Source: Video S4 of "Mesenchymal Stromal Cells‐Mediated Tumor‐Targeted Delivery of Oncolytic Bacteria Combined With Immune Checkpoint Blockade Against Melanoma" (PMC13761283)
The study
The authors load human umbilical cord mesenchymal stromal cells (MSCs) with the attenuated Salmonella typhimurium strain VNP20009 (VNP), inject them into the tail vein of C57BL/6J mice bearing subcutaneous B16F10 melanomas, and compare them with free VNP.

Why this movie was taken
It is one of three videos (S2–S4) from intravital imaging of the melanoma, made to follow injected cells and bacteria. Blue marks tumor blood vessels, red is VNP expressing DsRed, and green is MSCs expressing EGFP. Single merged panel, 241 frames; no clock, scale bar or label is visible in the first and last frames. The study imaged tumors at 18, 24 and 48 h after injection. The caption does not give this video's treatment or time point; green signal is present, which suggests, but does not prove, the MSC-loaded VNP group. The frame interval is not stated, and it is not stated whether the frames are a time series or a depth series.

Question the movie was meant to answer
Where are the red and green signals relative to the blue vessels, and do their positions or numbers change during the recording?

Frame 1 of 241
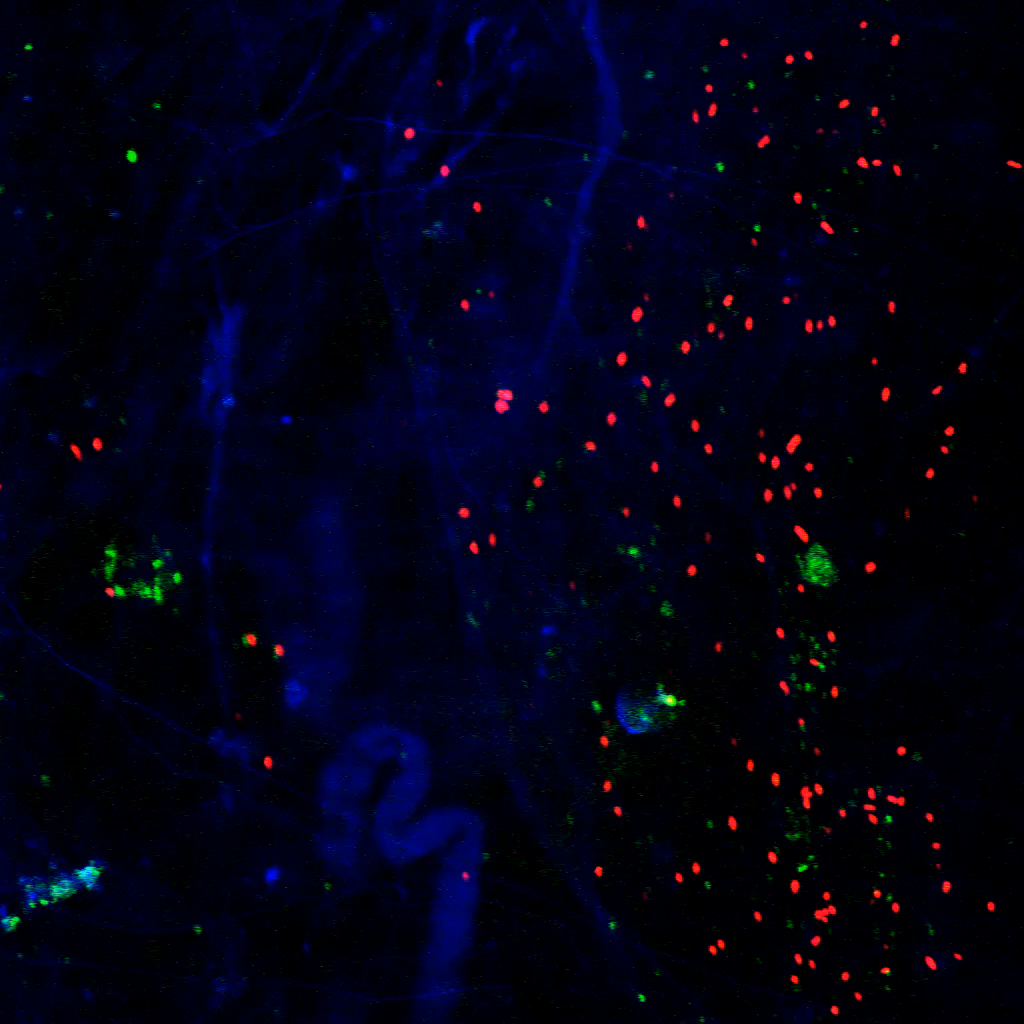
The system is a B16F10 melanoma in a living mouse, with host vessels supplying it and injected bacteria and possibly their carrier cells within it. Tumor vessels are typically irregular and leaky. Attenuated Salmonella are known from other work to accumulate in tumors, where poor perfusion, low oxygen and weak immune clearance favor growth. MSCs loaded with VNP are meant to carry bacteria through the blood and release them in the tumor; this recording probes where both lie relative to vessels and whether that changes.

Here the vasculature is uneven: one wide, tightly looped vessel, typical of disordered tumor angiogenesis, lies among thin, straighter branches. The finest lines in the vessel channel are only about half as wide as a DsRed body, so some may be matrix fibers rather than vessels. Well over a hundred DsRed bodies, each a bacterium or a small cluster, are mostly separate and concentrated in a region with little vessel signal, so many have probably left the blood. One overlies the looped vessel, but a single view cannot show whether it is inside.

EGFP is sparse and divided among a ragged, ring-like patch, a rounder body and scattered puncta. A few DsRed bodies touch it, but most stand apart, compatible with release from MSCs or with bacteria never carried. The ring may still be one cell: in another recording from this study, with almost no DsRed, EGFP lies in round cells filled with separate grains. The smaller patches may be damaged MSCs, debris in phagocytes or, especially where EGFP and vessel signals overlap, autofluorescence.

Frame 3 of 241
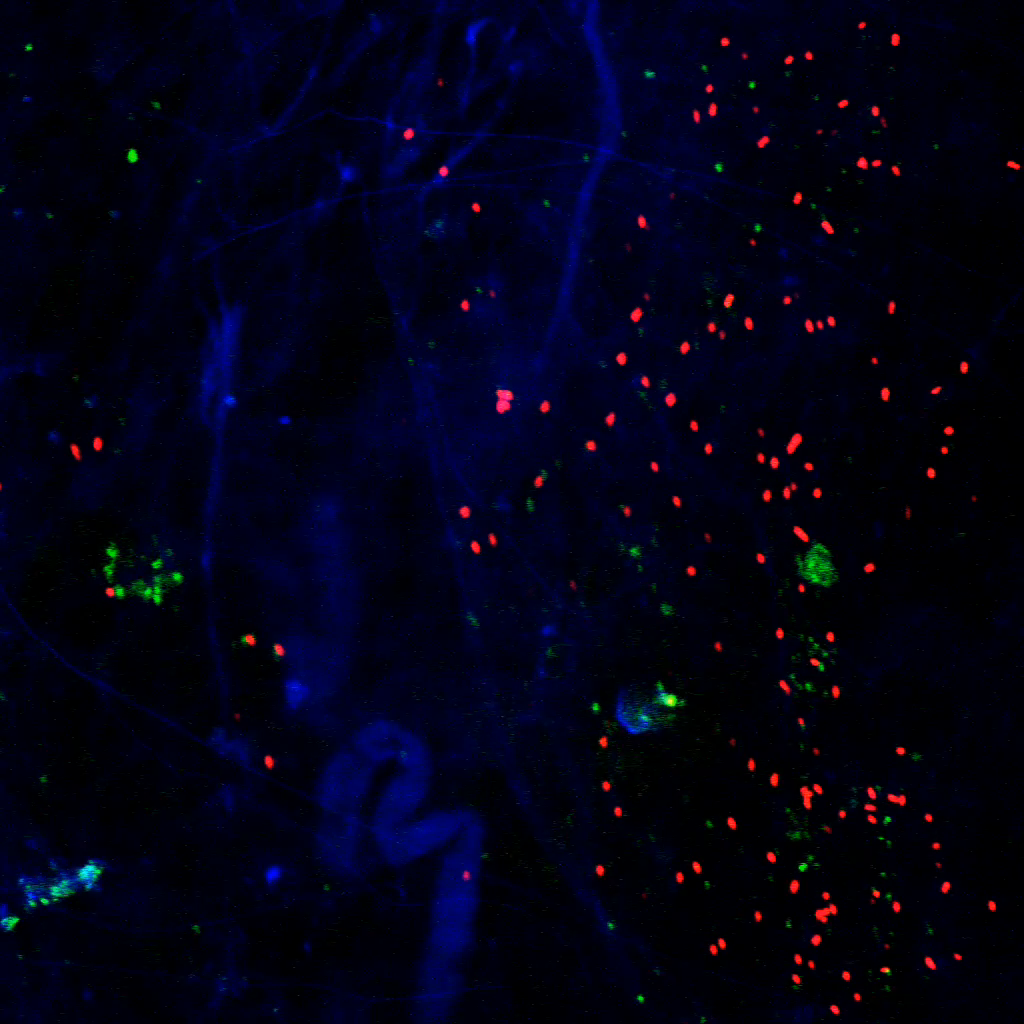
The bacteria and EGFP-bearing material are holding their places, with no visible redistribution over this short interval. The DsRed bodies, both in the vessel-poor region and near the vessels, keep the same neighbours. Freely swimming Salmonella would be expected to rearrange between frames unless sampling were extremely fast. These bodies are therefore more probably confined in matrix, attached to cells or held inside them, and some may be infected host cells rather than bare bacteria.

The looped vessel, by contrast, changes inside: dark gaps in its dyed lumen rearrange while its walls stay put, probably unlabelled blood cells passing through. The DsRed body over this vessel does not move with them, so it is not being carried in the stream. It could be stuck to the wall, or lie above or below the lumen; stagnant blood is less likely. The ragged EGFP ring keeps its attached DsRed body, and the two small DsRed-EGFP pairs nearby stay together. That supports a lasting association but shows neither release nor uptake. If these frames are closely spaced depths, the same stability would say nothing about motility.

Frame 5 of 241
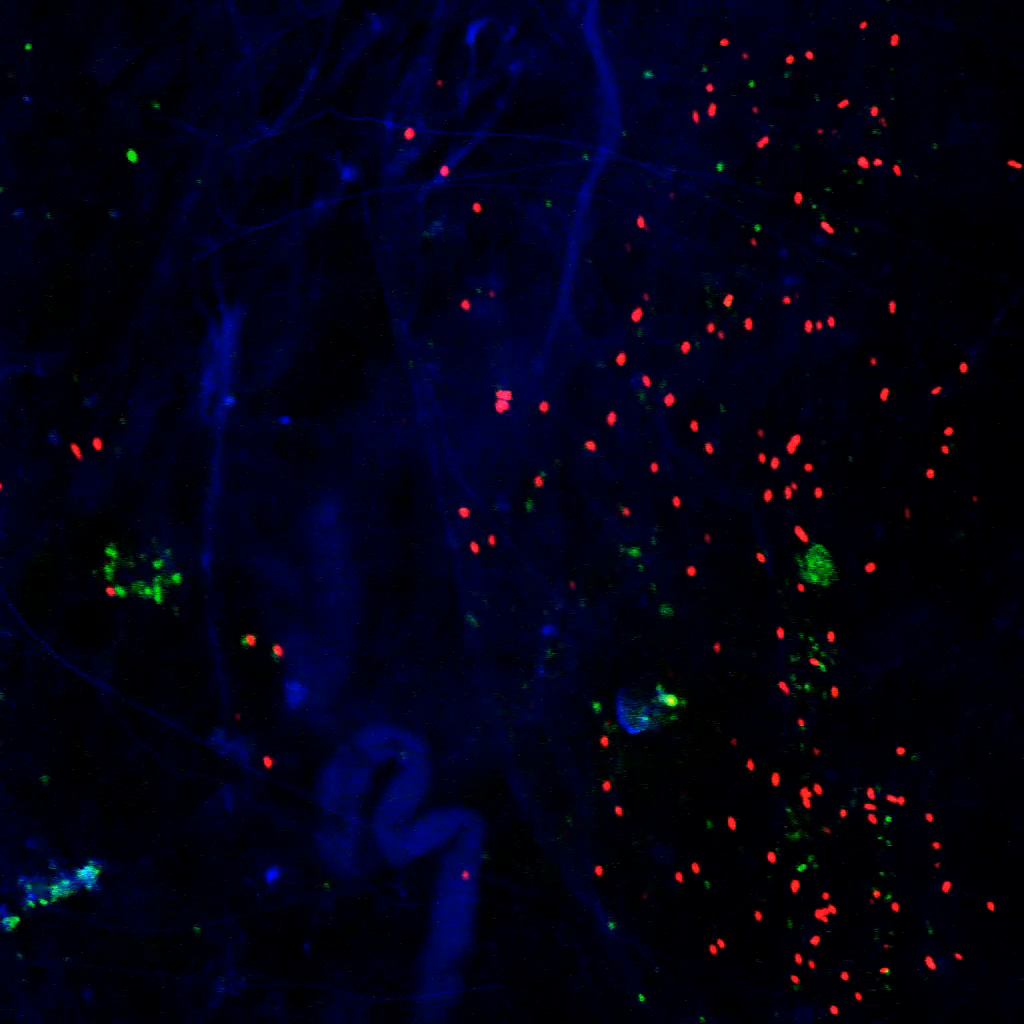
The bacteria and EGFP-bearing material show no net movement, release or loss over these frames: the DsRed bodies keep their neighbours, and their tiny shifts in differing directions are no larger than frame-to-frame jitter. This extends the case for confinement, if the frames are a time series.

The steady view allows a size comparison, but the answer depends on which EGFP body is a whole cell. The rounder one is only about four DsRed-body lengths across. If it were a whole MSC, typically 15–20 µm when rounded, each DsRed body would be 4–5 µm long, too large for one Salmonella of roughly 2 µm, so many would be clusters or bacteria-laden cells. If the EGFP ring, about eight body lengths across, is the whole cell instead, each body would be near 2 µm. The dark gaps in the looped vessel are roughly as large as a DsRed body; if they are red cells of about 6 µm, the larger estimate is favored, though blur enlarges small bright objects.

One rounded structure carries vessel-channel signal and EGFP, with an edge spot bright in both EGFP and DsRed. It could be a phagocyte holding carrier debris, dye and bacteria, but such broad overlap also fits autofluorescence.

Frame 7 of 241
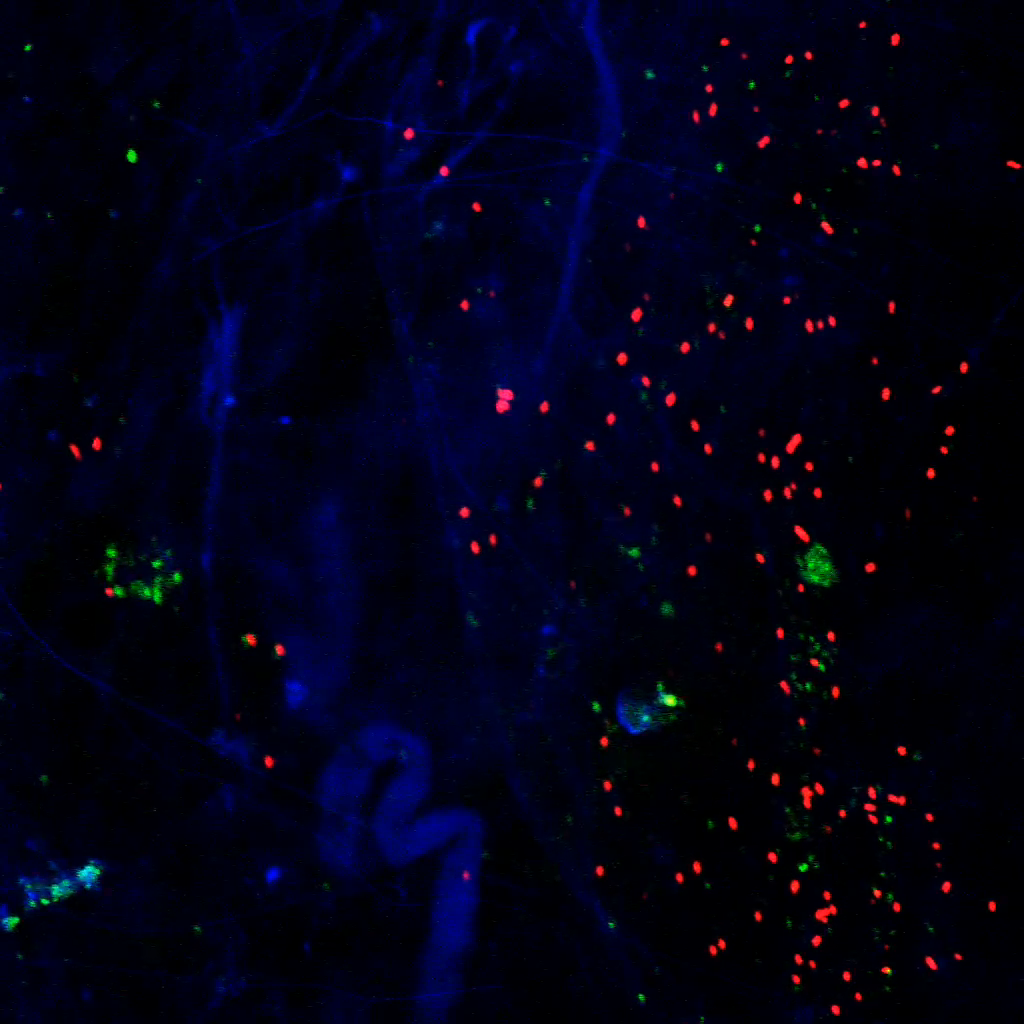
The bacteria and EGFP-bearing material remain in place, with no visible release, uptake, division or loss. The remaining displacements are a pixel or two, and several widely separated DsRed bodies appear to shift together. This suggests breathing, pulse or scan jitter rather than bacteria swimming independently. The looped vessel keeps its width and course, and no DsRed or EGFP body is seen passing along it, though slow sampling could miss fast flow.

The two small DsRed-EGFP pairs keep EGFP at the edge of the DsRed body. Similarly bright DsRed bodies elsewhere show only faint EGFP-channel signal centered on themselves, as spill would, whereas the pairs' EGFP is two to three times brighter and off to one side. Simple spill of DsRed signal therefore explains the pairs poorly. The EGFP could be a remnant of the carrier MSC still attached to bacteria, or MSC debris and bacteria engulfed together by a host phagocyte. Chance overlap in depth also remains possible, and this interval cannot separate these origins.

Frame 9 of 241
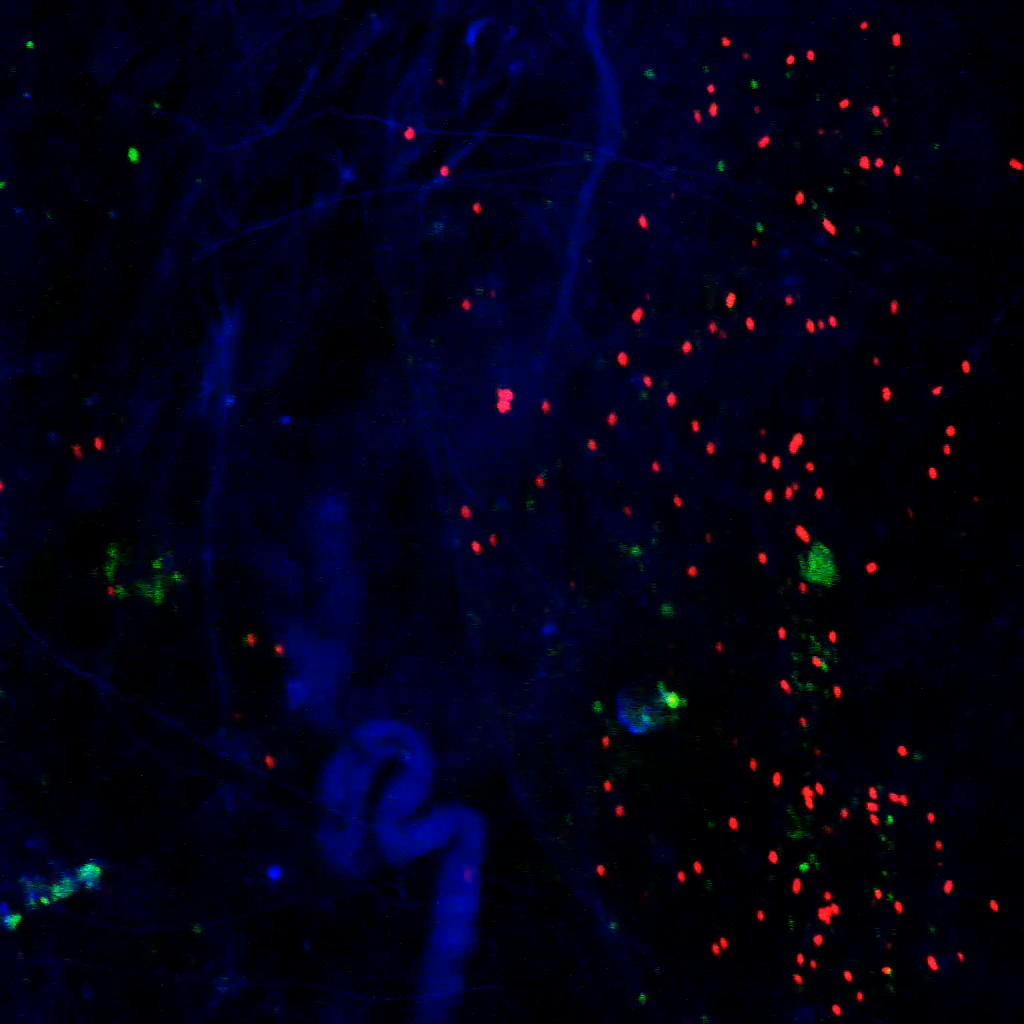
The tumor itself probably did not change here; the imaged plane appears to have shifted in depth, by sample movement or a depth series. The wide vessel brightens and reveals a segment running toward the straight vessel above the loop. Meanwhile the ragged EGFP ring, both DsRed-EGFP pairs and fine vessel branches nearby dim together without moving apart, and the rounder EGFP body fills in. Vessel refilling, bacterial death or MSC breakdown would each explain only part of this coordinated pattern.

The DsRed body over the looped vessel fades as the vessel strengthens, so it probably sits at a different depth from the lumen's center: outside the vessel or against its wall, rather than carried in mid-stream. The pairs fade as units, so their bacteria and EGFP material lie at similar depths, making chance overlap less likely.

My earlier inference of confinement now looks weaker, because successive depths would also show bacteria with unchanged neighbours.

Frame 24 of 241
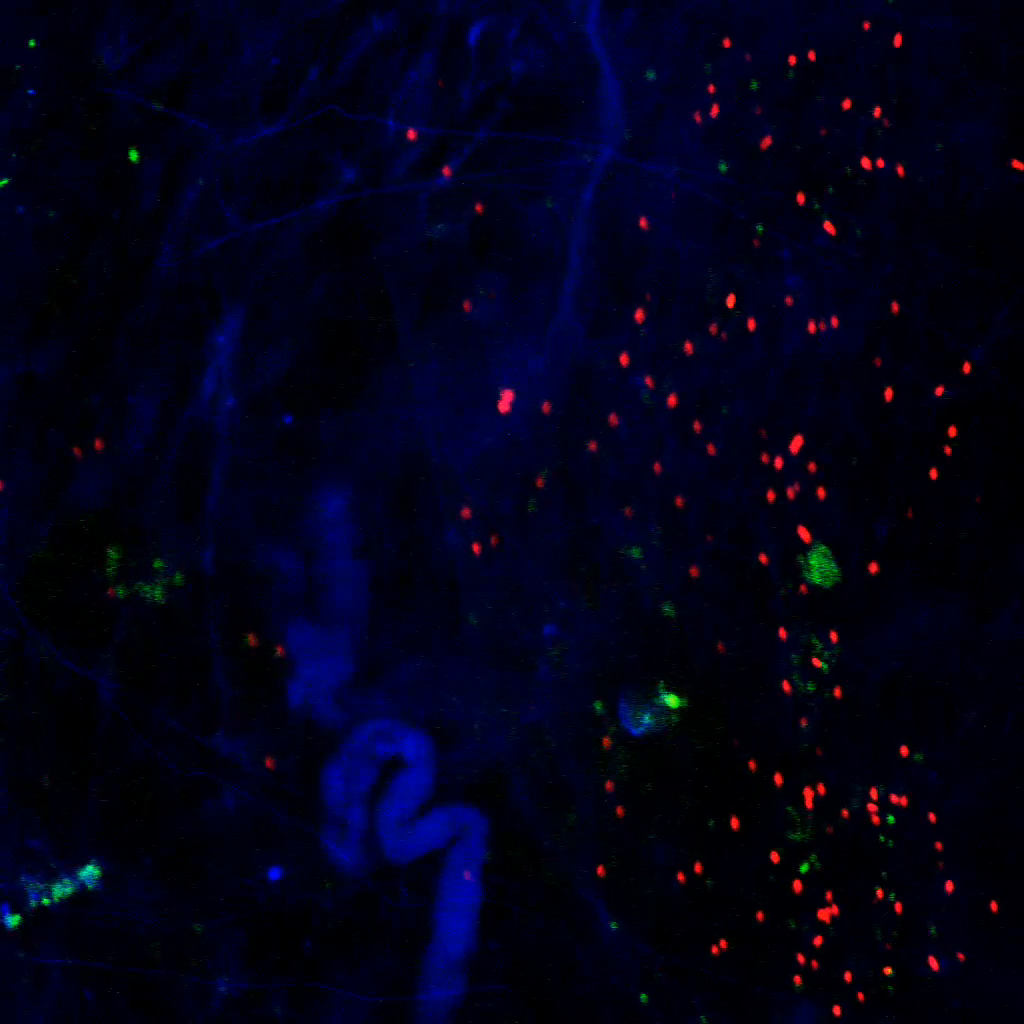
The tumor is being moved in and out of the imaging plane, probably by the mouse's breathing, while its bacteria and EGFP-bearing material stay where they are. Since frame 9 the EGFP ring and the DsRed-EGFP pairs regained full brightness, held it for several frames, then faded quickly as the looped vessel strengthened again. A longer hold with a brief dip fits the pause between breaths in an anesthetized mouse; slow vasomotion is less likely because the vessel keeps its width.

This reversal corrects my concern about a depth series: a one-way stack would not return to the same plane, so this is probably a time series and confinement regains support. DsRed bodies come back with the same neighbours, which argues against free swimming. The body over the looped vessel also returns, so it is probably stuck to the wall or outside it. If the rhythm is breathing, the interval is only seconds, too short to expect division or MSC breakdown.

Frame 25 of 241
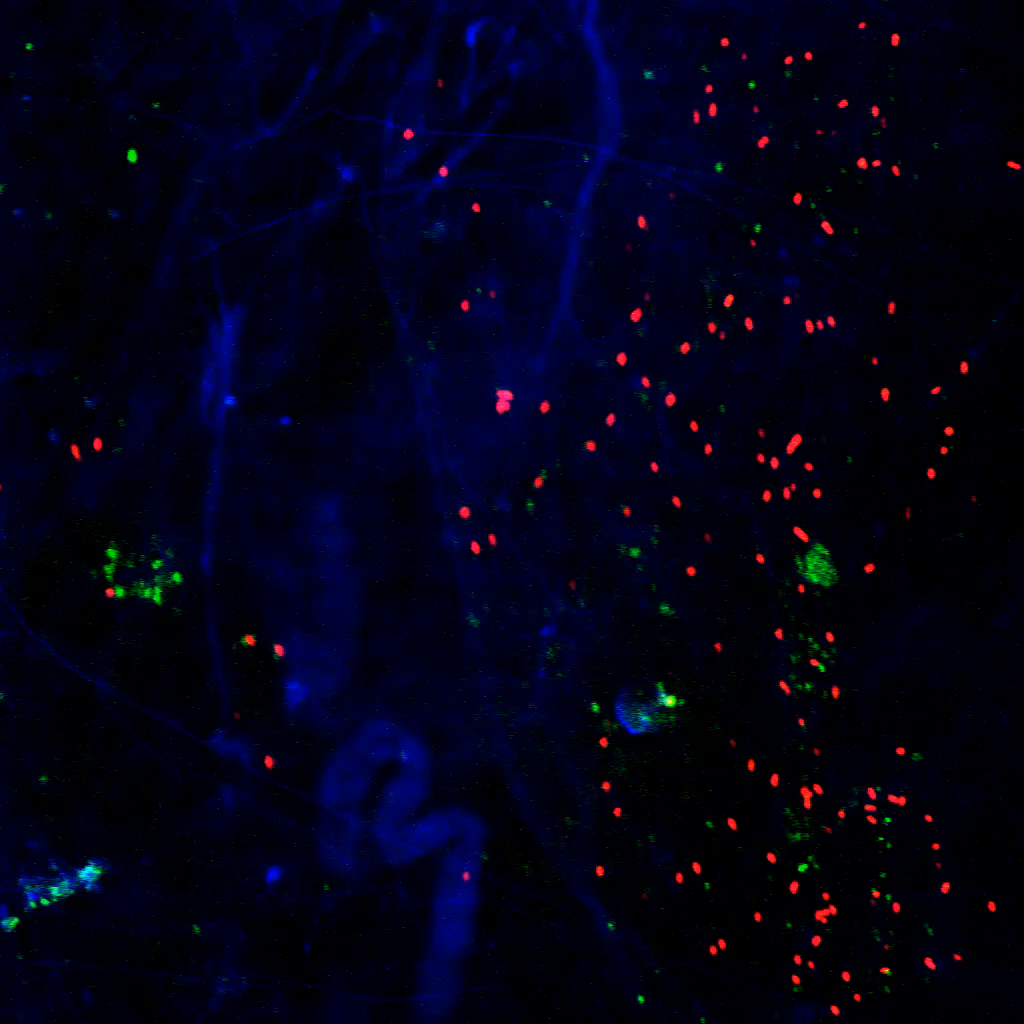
The tumor has swung back to its usual resting depth within one frame, which supports a brief breath followed by a longer pause. The EGFP ring, both DsRed-EGFP pairs and the fine vessels sharpen together as the looped vessel dims. DsRed and EGFP fluorescence recovering this fast cannot reflect bacterial growth or new reporter expression.

The body over the loop again brightens as the lumen weakens, so it more probably lies outside the vessel or against one wall, in the layer of fine branches. A long, thin vessel also reappears, with three DsRed bodies on or beside it. These bacteria may be perivascular, or stuck in or against a capillary, so not every body outside the large vessels need have escaped the blood.

Bacteria in the vessel-poor region change little in brightness, and the field shifts sideways only slightly. The tissue may therefore be tilting, with less depth movement there, and no bacterium visibly migrates.

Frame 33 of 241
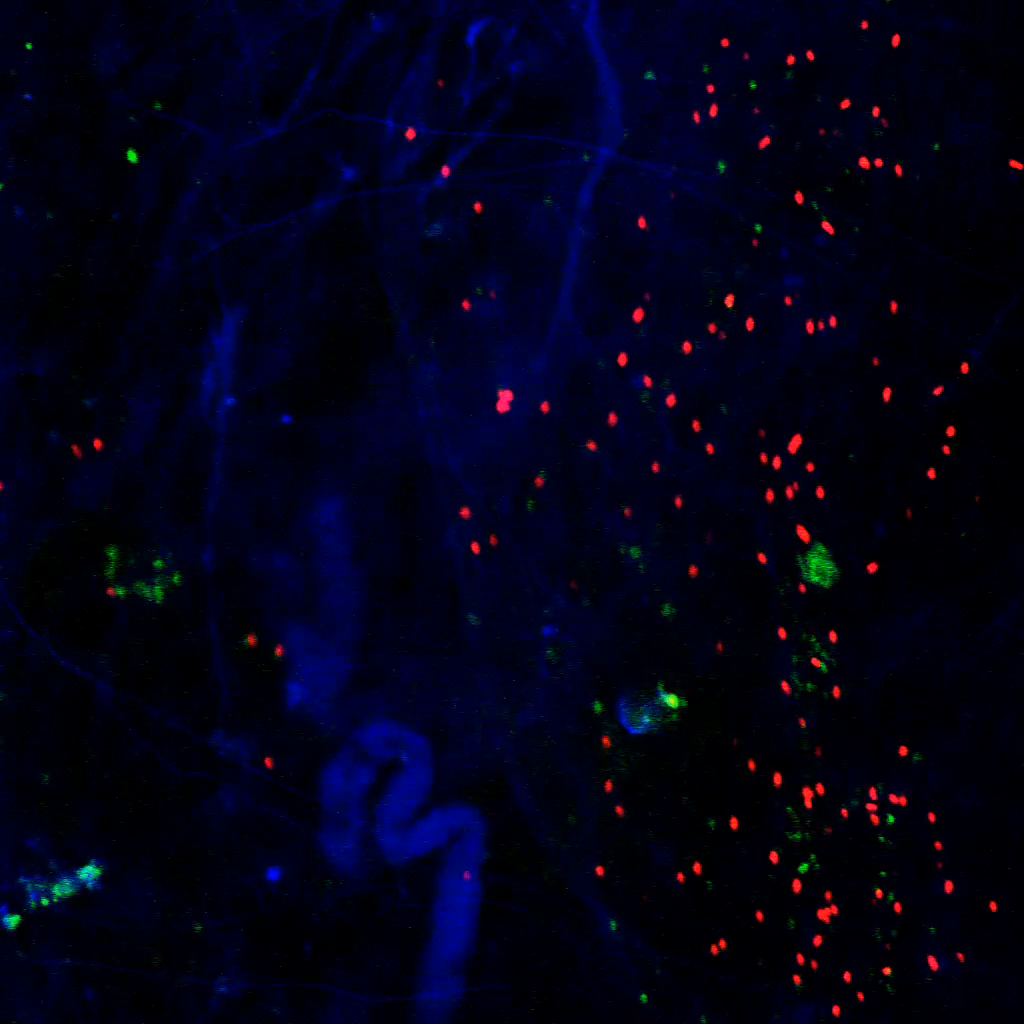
The tumor holds its resting depth for most of this interval, then begins another displacement at the end, so the tissue moves while its bacteria stay put. The EGFP ring and both DsRed-EGFP pairs keep their brightness and arrangement through the hold. In the last frame they dim abruptly while the looped vessel and the wide segment above it strengthen. A repeated long hold and quick shift strengthens the breathing explanation, although slow sampling could alias a faster breath.

The hold tests motility better than the jolts do: with the plane steady for several frames, no DsRed body leaves its neighbours, which further supports bacteria trapped in matrix or held by cells.

During the jolt, bacteria in the vessel-poor region shift slightly together without dimming, while the EGFP ring fades almost in place. The tissue therefore probably tilts or stretches rather than moving as a rigid block. The body over the loop fades again, consistent with its lying off the lumen's center. No release, uptake or change in bacterial number is evident.

